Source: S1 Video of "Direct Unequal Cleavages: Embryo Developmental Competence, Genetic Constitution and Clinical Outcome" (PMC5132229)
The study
The authors review time-lapse records of human embryos from IVF and ICSI cycles, all with two pronuclei. They annotate how each embryo divides in its first cleavages and compare this with later development, chromosomes and clinical outcome.

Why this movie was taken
It is one of three example embryos illustrating the division classes used in the study. A single embryo is cultured in one well of an EmbryoScope incubator (37°C, 5.8% CO2, 5% O2 as the stated conditions). Unstained transmitted-light images, red LED (635 nm), no fluorescent marker; grey levels report only optical contrast. The system records every 10 min in seven focal planes; one view is shown. The printed labels give the well (12) and the clock, from 0.7 h to 112.7 h. The early start suggests ICSI, since those oocytes could be loaded right after injection, but the caption does not say. Culture medium is changed on day 3. No scale bar. In this study a cell counts as a blastomere only if it has a visible nucleus; otherwise it is called a fragment.

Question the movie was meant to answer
How does this embryo divide at each early cleavage, how many nucleated daughter cells appear, and how does it develop afterwards?

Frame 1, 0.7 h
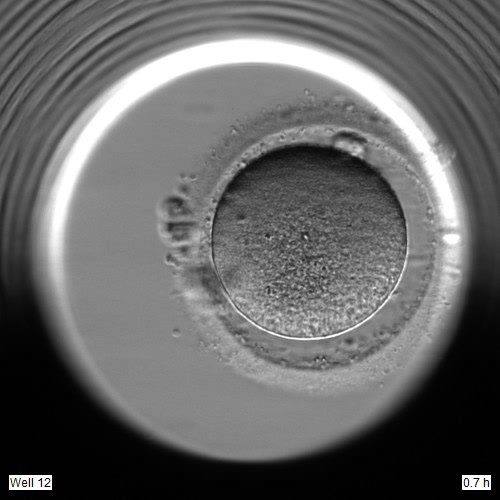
This is a human egg at the very start of development, still one large, round, undivided cell. It lies in a fluid-filled perivitelline space inside the zona pellucida, the glycoprotein shell that will hold its daughter cells together, and a few probable cumulus remnants cling outside. A small body wedged between egg and zona is most likely the first polar body, the chromosome set discarded in meiosis I. I cannot make out a second polar body.

In human eggs generally, sperm entry triggers calcium oscillations that release the arrest at metaphase II. The egg then expels a second polar body, and two pronuclei form within hours. Here the finely granular cytoplasm shows no pronucleus, as expected if the clock starts near injection, so meiosis II is probably still being completed. The dark-to-light shading across the cell comes from the oblique optics, not from cytoplasmic polarity.

Early cleavages split the stored maternal cytoplasm with little growth, and the sperm normally brings the centrioles that help organise a bipolar spindle. Two poles should give two nucleated daughters; extra poles can pull chromosomes into three or more. The movie tests which happens at each division, and whether the embryo still compacts and forms a blastocyst.

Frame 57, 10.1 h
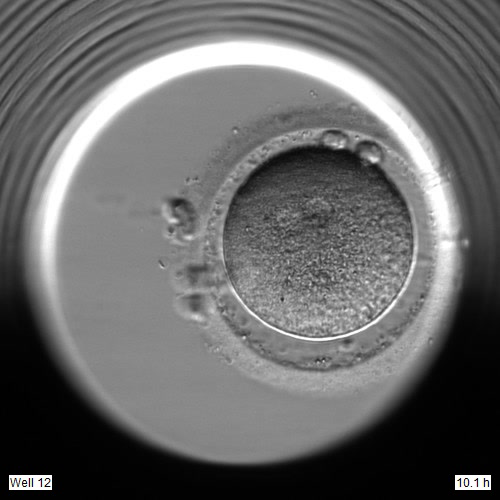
The egg has finished meiosis II and is now a zygote. A second body appears beside the first between 2.4 and 2.7 h, and both persist to 10.1 h. Each is about as large as the original single body, so this is more likely a newly expelled second polar body than the first one splitting, though I cannot tell which is which. In other ICSI eggs extrusion also follows injection by a few hours, which fits the timing here. The sperm-triggered calcium signal presumably drove cyclin B destruction and anaphase, and the spindle's position at the cortex kept the division extremely unequal, sparing nearly all the cytoplasm for the embryo.

From about 8 h the cytoplasm changes texture on the polar-body side, and by 9.4–10.1 h this resolves into two faint, adjoining rounded patches. They are probably the two pronuclei forming, although I see no clear envelopes or nucleoli yet. The zygote remains undivided; DNA replication normally follows inside the pronuclei.

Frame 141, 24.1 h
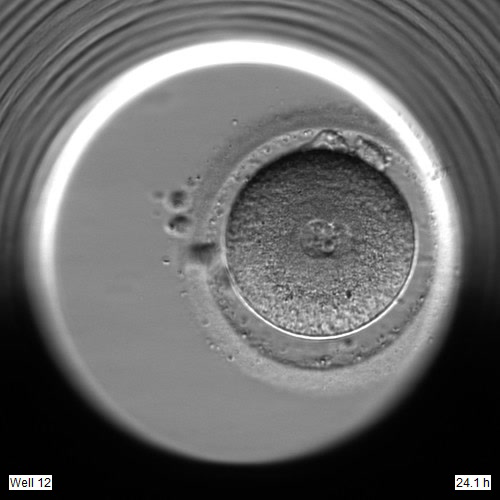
The zygote has formed two pronuclei and brought them together at its centre, in preparation for the first mitosis. The two faint patches at 10.1 h were their beginning: by 11.4 h two rounded nuclei lie side by side beneath the polar bodies, and by 16.4 h they touch near the centre with clear envelopes and several nucleolus precursor bodies each. In other mammalian zygotes, dynein carries pronuclei along microtubules, in human eggs largely from the sperm aster, probably as here. The cytoplasm around them becomes smoother while coarse granules collect farther out, probably organelles rearranged along the same microtubules.

From 19.4 h the pronuclei increasingly overlap in view. This is more likely one turning in front of the other than fusion, since mammalian pronuclei normally keep separate envelopes until mitosis. Nuclear outlines persist at 24.1 h, so the zygote has not yet entered open mitosis; DNA replication is presumably finished or nearly so. The polar bodies meanwhile become irregular and appear to be fragmenting, without visible harm to the zygote.

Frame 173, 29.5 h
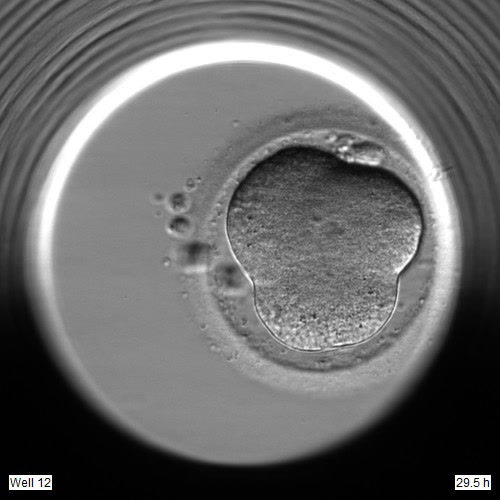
The zygote has entered its first mitosis and is now pinching into three lobes at once, rather than two. The overlapping pronuclei stay near the centre through 27.2 h, when their outline is already blurring, and are gone by 27.5 h, so the envelopes broke down within about 20 minutes, presumably driven by CDK1–cyclin B. The coarse granules disperse and the cytoplasm becomes uniform, and the cell is still essentially round at 29.2 h, while chromosomes were probably being gathered on a spindle. By 29.5 h three furrows indent it, one beside the polar bodies, with cytoplasm still continuous in the middle, so all three began within about 20 minutes of each other.

In animal cells, the spindle midzone and asters tell the cortex where RhoA should build the actomyosin ring. Three simultaneous furrows therefore suggest a tripolar spindle, perhaps from extra or prematurely separated sperm centrioles; two pronuclei argue against an extra sperm. The spindle itself is invisible here. A furrow could still regress, so a true three-way division needs three separate cells, each with a nucleus.

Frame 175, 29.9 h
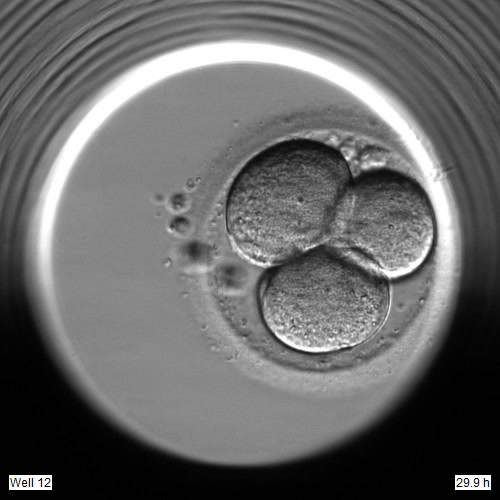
The zygote has carried all three furrows through and now appears as three rounded cells, so the three-way cut did not regress into an ordinary two-cell division. Within about 25 minutes the furrows deepened from shallow notches until they met near the centre, as expected if actomyosin rings contracted along three planes together. The polar body remnants sit in the cleft between two of the daughters. One daughter is clearly larger in this view, so the cytoplasm was probably shared unequally, as an asymmetric or off-centre tripolar spindle could produce. Thin cytoplasmic bridges could still link the cells, since their contacts overlap in the middle.

No nucleus is visible in any daughter yet; envelopes normally reform soon after anaphase. If the spindle was tripolar, the zygote's 92 replicated chromatids were split three ways, averaging about 31 per cell instead of 46, making aneuploidy very likely. Until nuclei appear, one "cell" could still be an anucleate fragment.

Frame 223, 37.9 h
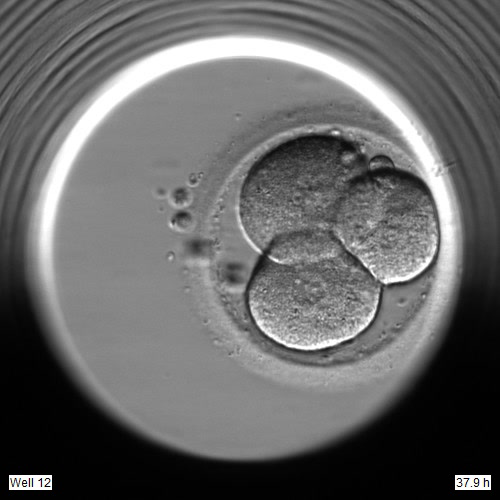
The three daughters have settled into interphase, and none divides over these eight hours. By 31.2 h they have relaxed from separate rounded cells into a closely pressed cluster, as cells usually do when mitotic cortical tension falls. The border between the largest cell and its neighbour beside the polar bodies is hard to trace then but clear again from 32.5 h, so overlap is more likely than fusion, and the three-way cut has held.

Nuclei are being rebuilt in at least two cells: a rounded patch with nucleolus-like spots appears in the largest cell from about 33.9 h and is ringed most clearly at 36.9–37.2 h, and another lies in the lower cell from about 35.2 h, still visible at 37.9 h. The third cell shows only uneven texture, so I cannot confirm its nucleus and three nucleated blastomeres remain unproven. The nucleated cells are probably replicating DNA; in other human embryos this cycle lasts roughly 10–12 h. Any chromosome imbalance would be copied too, without visibly stopping the cells so far.

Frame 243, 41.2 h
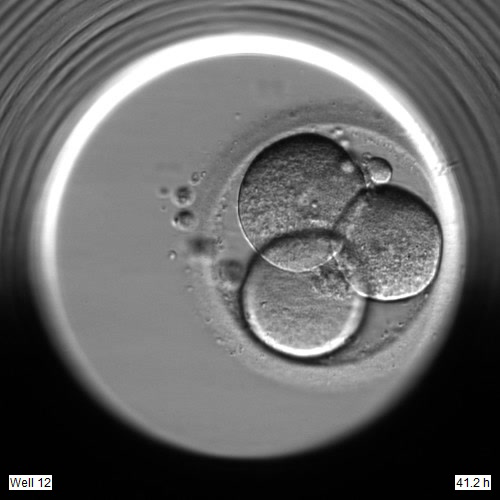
The three daughters remain undivided, about 11 h after the first cleavage, while they round up and shift against one another. The lower cell becomes rounder, and the cell beside the polar bodies slides down and overlaps less with the largest one, leaving clearer borders. Rising cortical tension before mitosis could do this, but so could simple rolling within the zona.

A coarse granular cluster appears where the three cells meet from about 38.9 h and persists through 41.2 h. It may be small fragments shed into the cleft, or organelles gathered at one side of the lower cell, whose remaining cytoplasm looks smoother, though that cell has also drifted out of focus. The nucleolus-like spots in the lower cell are no longer clear. Envelope breakdown is possible at this age, but defocus could hide a nucleus equally well. The third cell shows faint spots around 38.2–38.9 h, suggestive of a nucleus but without a convincing envelope. No cell shows a furrow, so a second mitosis is not established.

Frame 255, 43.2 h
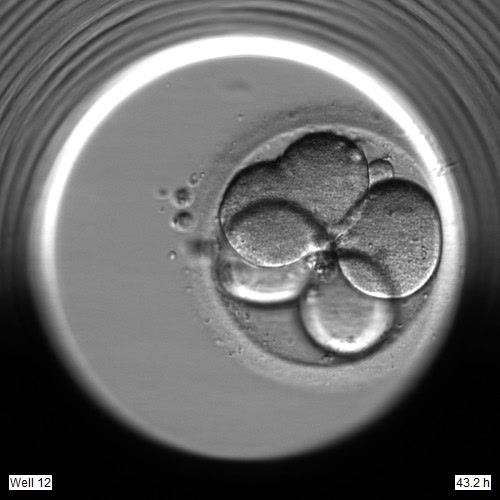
The embryo has entered its second round of cleavage, about 13 h after the three-way cut, and the three daughters are not in step. The lower cell stays round to 42.2 h, is notched by 42.5 h, and appears as two similar-sized cells by 42.9 h. The largest cell follows: its cytoplasm becomes more uniform by 41.9–42.2 h and its nucleolus-like spots are lost, consistent with envelope breakdown. By 43.2 h a furrow divides it into two lobes that are still joined. The third cell is rounder and finer-textured but uncleaved, so mitosis there is only possible.

Two-way furrows suggest bipolar spindles this time, which would tend to pass on any earlier chromosome imbalance. They also support the nuclei seen in both cells, and the lower cell's earlier rounding was probably mitotic.

The granular cluster ends up compact and vesicle-like in the central cleft, outside the new daughters, favouring small fragments over organelles. No new nuclei are visible yet.

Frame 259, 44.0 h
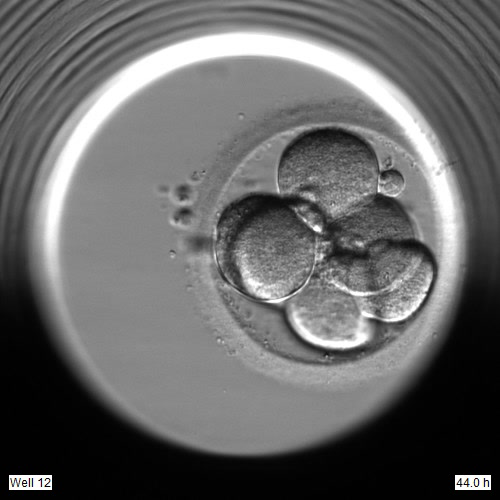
The embryo has completed its second round of cleavage, going from three cells to what I read as six. The largest cell's furrow closes by 43.6 h, leaving one round daughter next to the polar body and another overlapping a daughter of the lower cell. The third cell, still whole at 43.2 h, is also cut in two by 43.6 h, so its rounding was mitotic. All three cells therefore cleaved within about an hour, a modest asynchrony. The doubled outlines on the third cell's side fit overlapping neighbours better than an extra daughter, though stacking makes the count less certain.

If the first spindle was tripolar, each daughter probably inherited one pole and duplicated its centrosome, restoring bipolar spindles. The third cell's division supports it having been a blastomere rather than a fragment, without showing its nucleus.

Small vesicle-like bodies now spread through the central clefts, probably fragments rearranged or newly shed during cleavage. No nuclei are clear at 44.0 h, so six nucleated blastomeres remain unproven.

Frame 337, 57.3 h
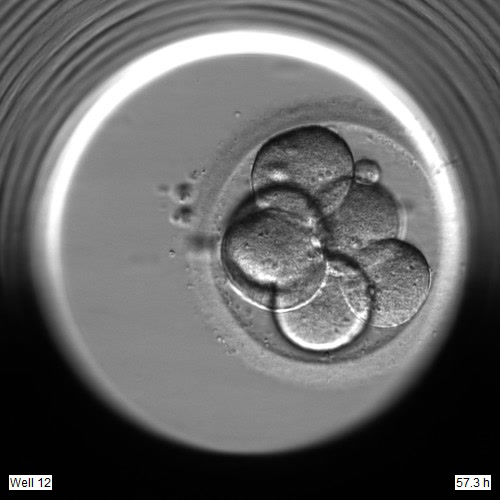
The embryo is in interphase of its third cycle: all six cells persist without another furrow for about 13 h, roughly as long as the three-cell stage lasted. By 46.7 h they have relaxed into a steadier, broader-contacting cluster, and the confusing doubled outlines have resolved into two overlapping cells, which supports the count of six. The vesicle-like material in the central clefts is also less conspicuous; it may have been resorbed or simply covered.

Nuclei are re-forming. In the cell beside the polar body a rounded, outlined nucleus becomes visible by about 46.3–47.0 h, some three hours after cleavage, and its nucleolus-like spots are grouped at 57.3 h, so that cell is a true blastomere. Fainter spots occur in some other cells, but I cannot confirm six nuclei. Replication is presumably under way or finished. In other human embryos, major genome activation begins around the four- to eight-cell stage, so these cycles probably still rely largely on maternal products, which could let aneuploid cells continue.

By 57.3 h the stacked pair has slid apart slightly, but borders remain distinct, with no compaction.

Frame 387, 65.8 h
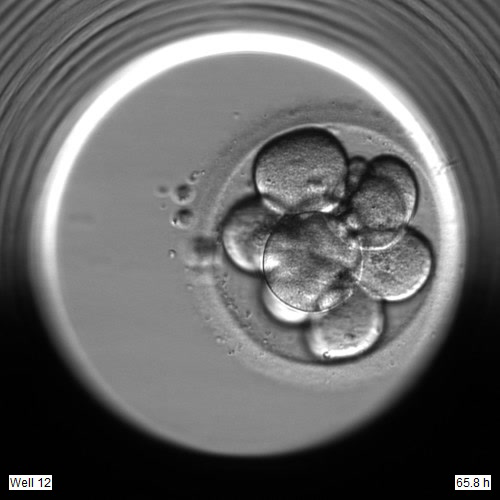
The embryo has begun its third round of cleavage, now clearly out of step. All six cells stay whole through 63.3 h, about 20 h after the last divisions, while the stacked pair slides apart; the upper cell of that pair shows a rounded nucleus with a nucleolus-like centre around 60 h. By 63.7 h one of the pair has split into two. By 65.1–65.5 h two daughters replace the cell just below the polar body on the far side, and between 65.5 and 65.8 h the lowest cell probably divides too. I see eight outlines; a ninth cell may lie under the large central one. Three cells remain whole: the central one, the one beside the polar body and a large outer cell on the far side.

This cycle outlasts the roughly 13 h three-cell stage. Chromosome imbalance, slow replication or incomplete genome activation could each delay mitosis, but none is visible here. Cleavage shows that aneuploidy, if present, has not halted every lineage.

Granular fragments reappear in the central cleft from 58.7 h, so they were covered rather than fully resorbed. Most nuclei remain hidden, and rounded, distinct borders show no compaction.

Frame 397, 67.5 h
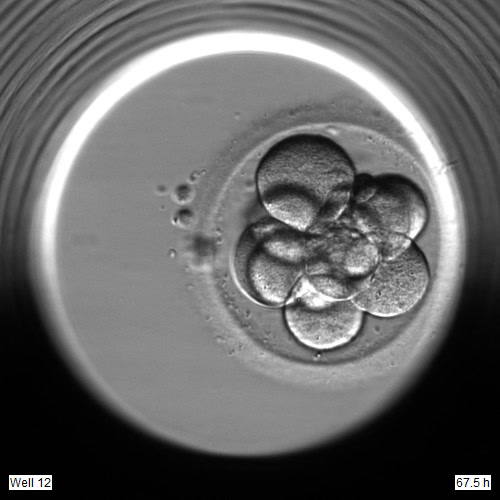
The embryo continues its staggered third round of cleavage, and the large central cell that was still undivided at 65.8 h now appears to have split in two. That cell slides over its neighbours on the side away from the polar body and keeps one broad outline through 67.1 h. By 67.5 h a sharp notch separates two rounded lobes along its lower edge, so the furrow probably cut through in about 20 minutes. This supports its having been an undivided blastomere and suggests another bipolar division, though overlapping cells make completion uncertain.

Four of the six cells have now probably divided, so ten are expected; I read at least nine. Two remain whole: the large outer cell on the far side, and the cell beside the polar body, which has become rounder and finely textured. That could be mitotic rounding, but it shows no furrow. Their delay may reflect slow replication or a checkpoint, neither visible here.

Most cells are still rounded and shift easily past one another, so strong E-cadherin-based adhesion and compaction have probably not begun. No nuclei can be confirmed in the crowded cluster.

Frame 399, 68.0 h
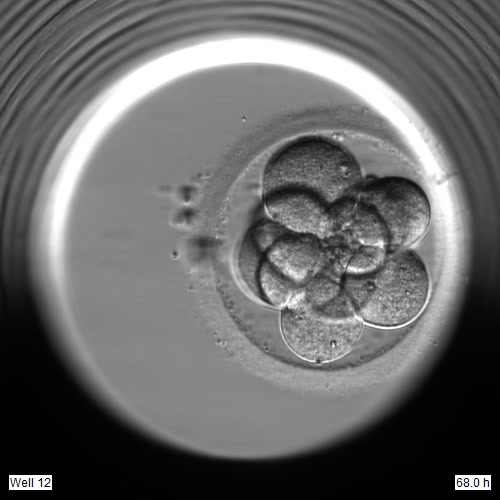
The embryo shows no clear new division in this half hour; it remains in its staggered third round of cleavage. Most of the apparent change comes from a shift of well and focal plane together with a missed recording, probably from dish handling around the day-3 medium change. The embryo and the debris outside its zona keep almost the same arrangement.

The new plane brings a layer of smaller, rounded blastomeres into focus over the central cleft, including one overlapping the large cell beside the polar body. That cell's contour was already partly visible at 67.5 h, so it was probably hidden rather than newly born. I now read about ten outlines, although some of the smaller ones could be fragments. Ten is the number expected if four of the six earlier cells have split in two while the large cell beside the polar body and the large outer cell on the far side have not.

Neither large cell shows a furrow, so the rounding of the one beside the polar body has not yet led to cleavage. Cell borders remain sharp and rounded, without compaction, and I cannot confirm nuclei.

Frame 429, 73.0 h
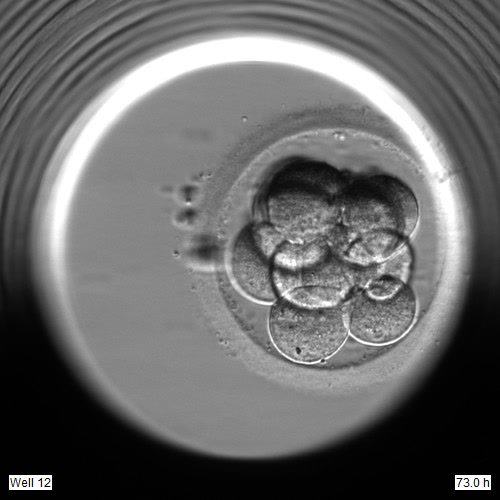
The embryo is finishing its third round of cleavage through separate, widely staggered divisions. The large outer cell on the far side shifts over its neighbours and lengthens at 72.7 h without a furrow; by 73.0 h two smaller cells occupy its place, so cytokinesis took about 20 minutes. I can follow this cell back to the six-cell stage, so it is a late third-round divider, with a cycle of roughly 29 h against about 20 h for its earliest-dividing relatives. Its clearer daughter has about four-fifths of the mother's diameter, as expected when the volume is halved. The small lens between the daughters may be their overlap or a fragment.

The cell beside the polar body is harder to judge. Between 68.3 and 69.0 h it turns dark and sinks behind its neighbours, but its lower rim stays in place, only slightly smaller, and no furrow is visible. It may have cleaved out of view or simply rolled.

Eleven or twelve cells are therefore expected, but fewer are clearly countable. The long delay could reflect damaged or missing chromosomes, slow replication or failing genome activation, none of it visible. Central fragments persist, nuclei remain unconfirmed, and the rounded borders show no compaction.

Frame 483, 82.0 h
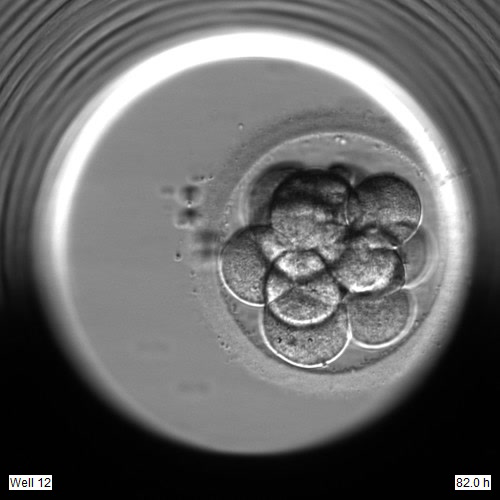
The embryo spends these nine hours mostly rearranging its blastomeres, with no unambiguous new division. On the far side a bright, pointed bulge pushes out between two cells at 73.3 h, and by 74.3 h a rounded, paler cell lies there against the zona and stays. It may be the second daughter of the recent division or a neighbour squeezed out from beneath. The small lens between the daughters narrows until it can no longer be followed by about 76 h; overlap explains this, but a small body slipping underneath would too, and a thin small contour lies beside the central cell again at 81–82 h. Around 79.0–80.4 h a smaller lobe appears within the cluster on that side, but by 82.0 h a single rounded contour dominates, so overlap is likelier than cleavage.

Adhesion may be rising locally: the two lowest cells, touching briefly at 73.0 h, share a longer, straighter border from about 76.0 h. Compaction, driven in other embryos by E-cadherin contacts and cortical actomyosin tension, is still not visible, since outer cells bulge with deep clefts. Most cells are presumably in interphase, perhaps now relying more on their own genomes. About 11–12 cells remain plausible, with nuclei unconfirmed.

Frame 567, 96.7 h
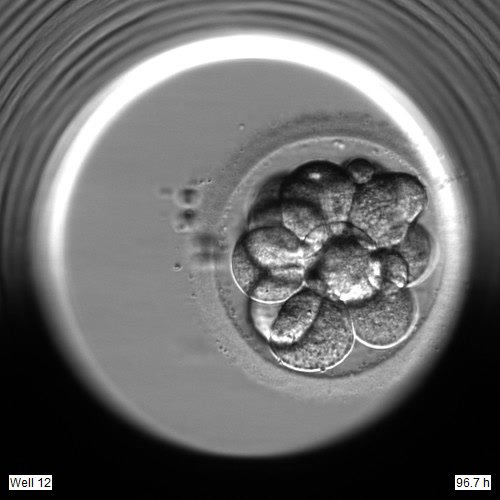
The embryo appears to be stalling: over nearly 15 h it reshuffles its cells without a clear division or compaction. In other human embryos compaction begins on average at about 79–88 h [PMC9883889], but here deep clefts still separate bulging cells. The long border between the two lowest cells has not led to wider flattening, which weakens my suggestion of rising adhesion.

Several changes are cells sliding over one another. The round cell overlying the lowest blastomere holds its place to about 93 h, then moves sideways toward the zona. By 96.7 h only a narrow granular strip of it still overlaps the lowest blastomere, and the rest looks pale because it lies out of focus over fluid. Its outline runs continuously around both parts, so this is overlap rather than a vacuole or a blastocoel. Two small round bodies also become distinct: one at the polar body's old position from about 83 h, matching the polar body in size, and one beside the central cell, which could be a fragment or a small cell.

One outer cell does look abnormal: the rounded cell next to the polar-body-sized body becomes coarse and angular, perhaps from cortical stress, squeezing or abortive division. Chromosome imbalance, with failing genome activation, could underlie the stall, but neither is visible.

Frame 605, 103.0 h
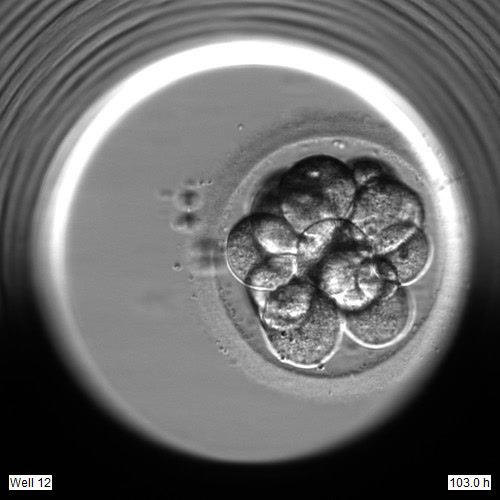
The embryo remains stalled, its cells changing shape and sliding without a clear division. At about 103 h, many other human embryos have compacted or are starting a blastocoel; here separate cells still bulge across deep clefts.

The angular cell beside the polar-body-sized body keeps a corner to about 98.4 h, loses it by about 100 h and stays whole and smooth. Its distortion was therefore reversible, probably a passing cortical contraction or squeezing by neighbours, with no sign of division.

The cell overlying the lowest blastomere reaches its farthest point toward the zona at about 99–100 h, then moves back inward, so its pale, unoverlapped part shrinks to a sliver by 103.0 h. The overlapping part becomes lumpy in outline, which could mean surface contraction or simply a change in overlap.

The central cell gains internal-looking borders from about 101.0 h. The small round body beside it slides across its face at this time, so overlap explains most of these lines better than cleavage. Continuing movement shows that some cortices remain active, even though cell-cycle progress and adhesion appear to be failing.

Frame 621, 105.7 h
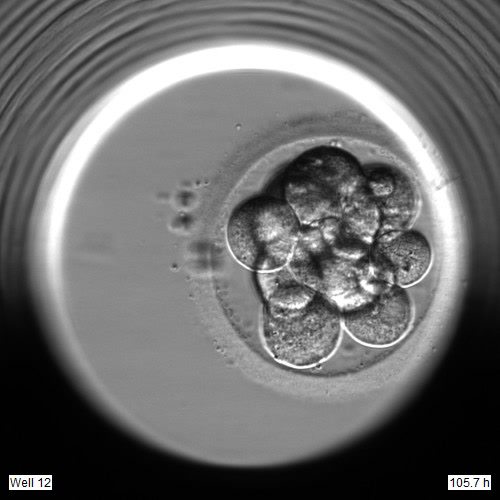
The embryo's upper layer rearranges abruptly, as an outer cell slides into the cluster while others stay apart. Little changes until about 104.3 h. Then the once-angular outer cell on the far side becomes scalloped by 105.0 h, and by 105.7 h it lies deeper in the cluster as a narrower body, exposing a coarser, paler cell that had been out of focus behind it. The small polar-body-sized body now lies against that cell. No furrow is visible, so inward sliding with some contraction is likelier than cleavage.

For the moment overlaps between neighbours shrink and central borders grow harder to trace. This could be a late attempt at compaction, which in other embryos is recognised when the boundaries between three or more neighbouring cells are lost [PMC9883889], but crowding of overlapping cells would look the same, and I see no lasting flattening against neighbours. At least four round, sharply bordered cells remain outside. In other human embryos, cells left out of compaction can carry severe chromosome loss [PMC5575028], but nothing here shows their chromosomes.

The lumpy body retreats from the lowest blastomere, leaving that cell round and intact, as expected for an overlapping neighbour.

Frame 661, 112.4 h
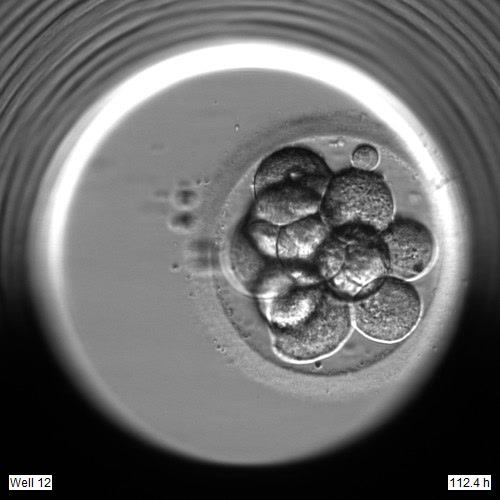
The embryo stays uncompacted: by 107.0 h the inner cells that were crowded together at 105.7 h have distinct round contours, and at 112.4 h sharp borders and deep clefts remain, so the earlier drawing-together was transient sliding or contraction. The cells keep shifting, which shows active cortices, but without lasting E-cadherin adhesion they cannot seal an epithelium, and no blastocoel is visible at an age when many other human embryos have one.

The small round body that has lain against one outer blastomere since about 105.7 h crosses its face, reaches its edge by 111.0 h and lies free against the zona by 112.4 h. A body of this size has sat in the same cleft since the polar body was last clear there, so it is probably the surviving polar body rolling outward, not a bleb newly pinched off.

The central cell gains a darker rim and more internal contours, from overlap, fragmentation or cleavage. No clear division is seen and nuclei remain unconfirmed. Failure after a three-way first cleavage fits chromosome imbalance, but does not prove it.

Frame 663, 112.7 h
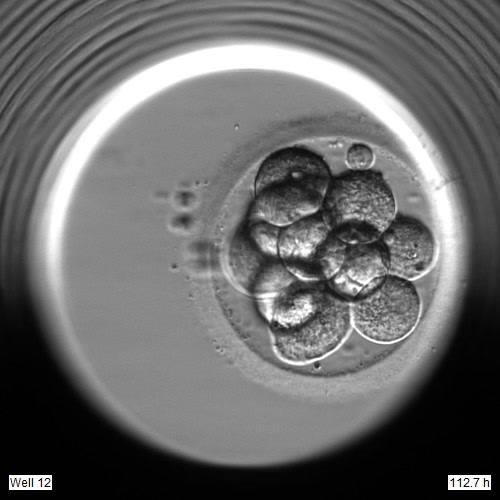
The embryo ends the recording as a loose cluster of separate blastomeres, with no compaction and no blastocoel. In these last minutes no cell divides; the cells only slide. The rounded outer cell under the freed small body overlaps the central cell, and their crossing outlines enclose a clear lens. A second inner cell shows a complete round contour that also crosses the central cell. Much of that cell's darker rim and internal borders, which I had left open to fragmentation or cleavage, is therefore better explained by overlap. Contacts that slide this easily suggest weak E-cadherin adhesion, probably without the sealed junctions a blastocoel needs.

The movie supports a three-way first cleavage, then mostly two-way, increasingly staggered divisions to roughly a dozen cells, followed by arrest. In other work 881 of 922 zygotes that cut directly into three or four cells arrested [PMC11180787], and an arrested embryo of this kind had three groups of cells with complementary chromosome losses [PMC5575028]. A tripolar spindle and resulting aneuploidy therefore remain the likeliest cause, but neither spindle nor chromosomes were visible, and a third nucleus after the first cleavage was never confirmed. Later recovery cannot be excluded, but nothing here suggests it.

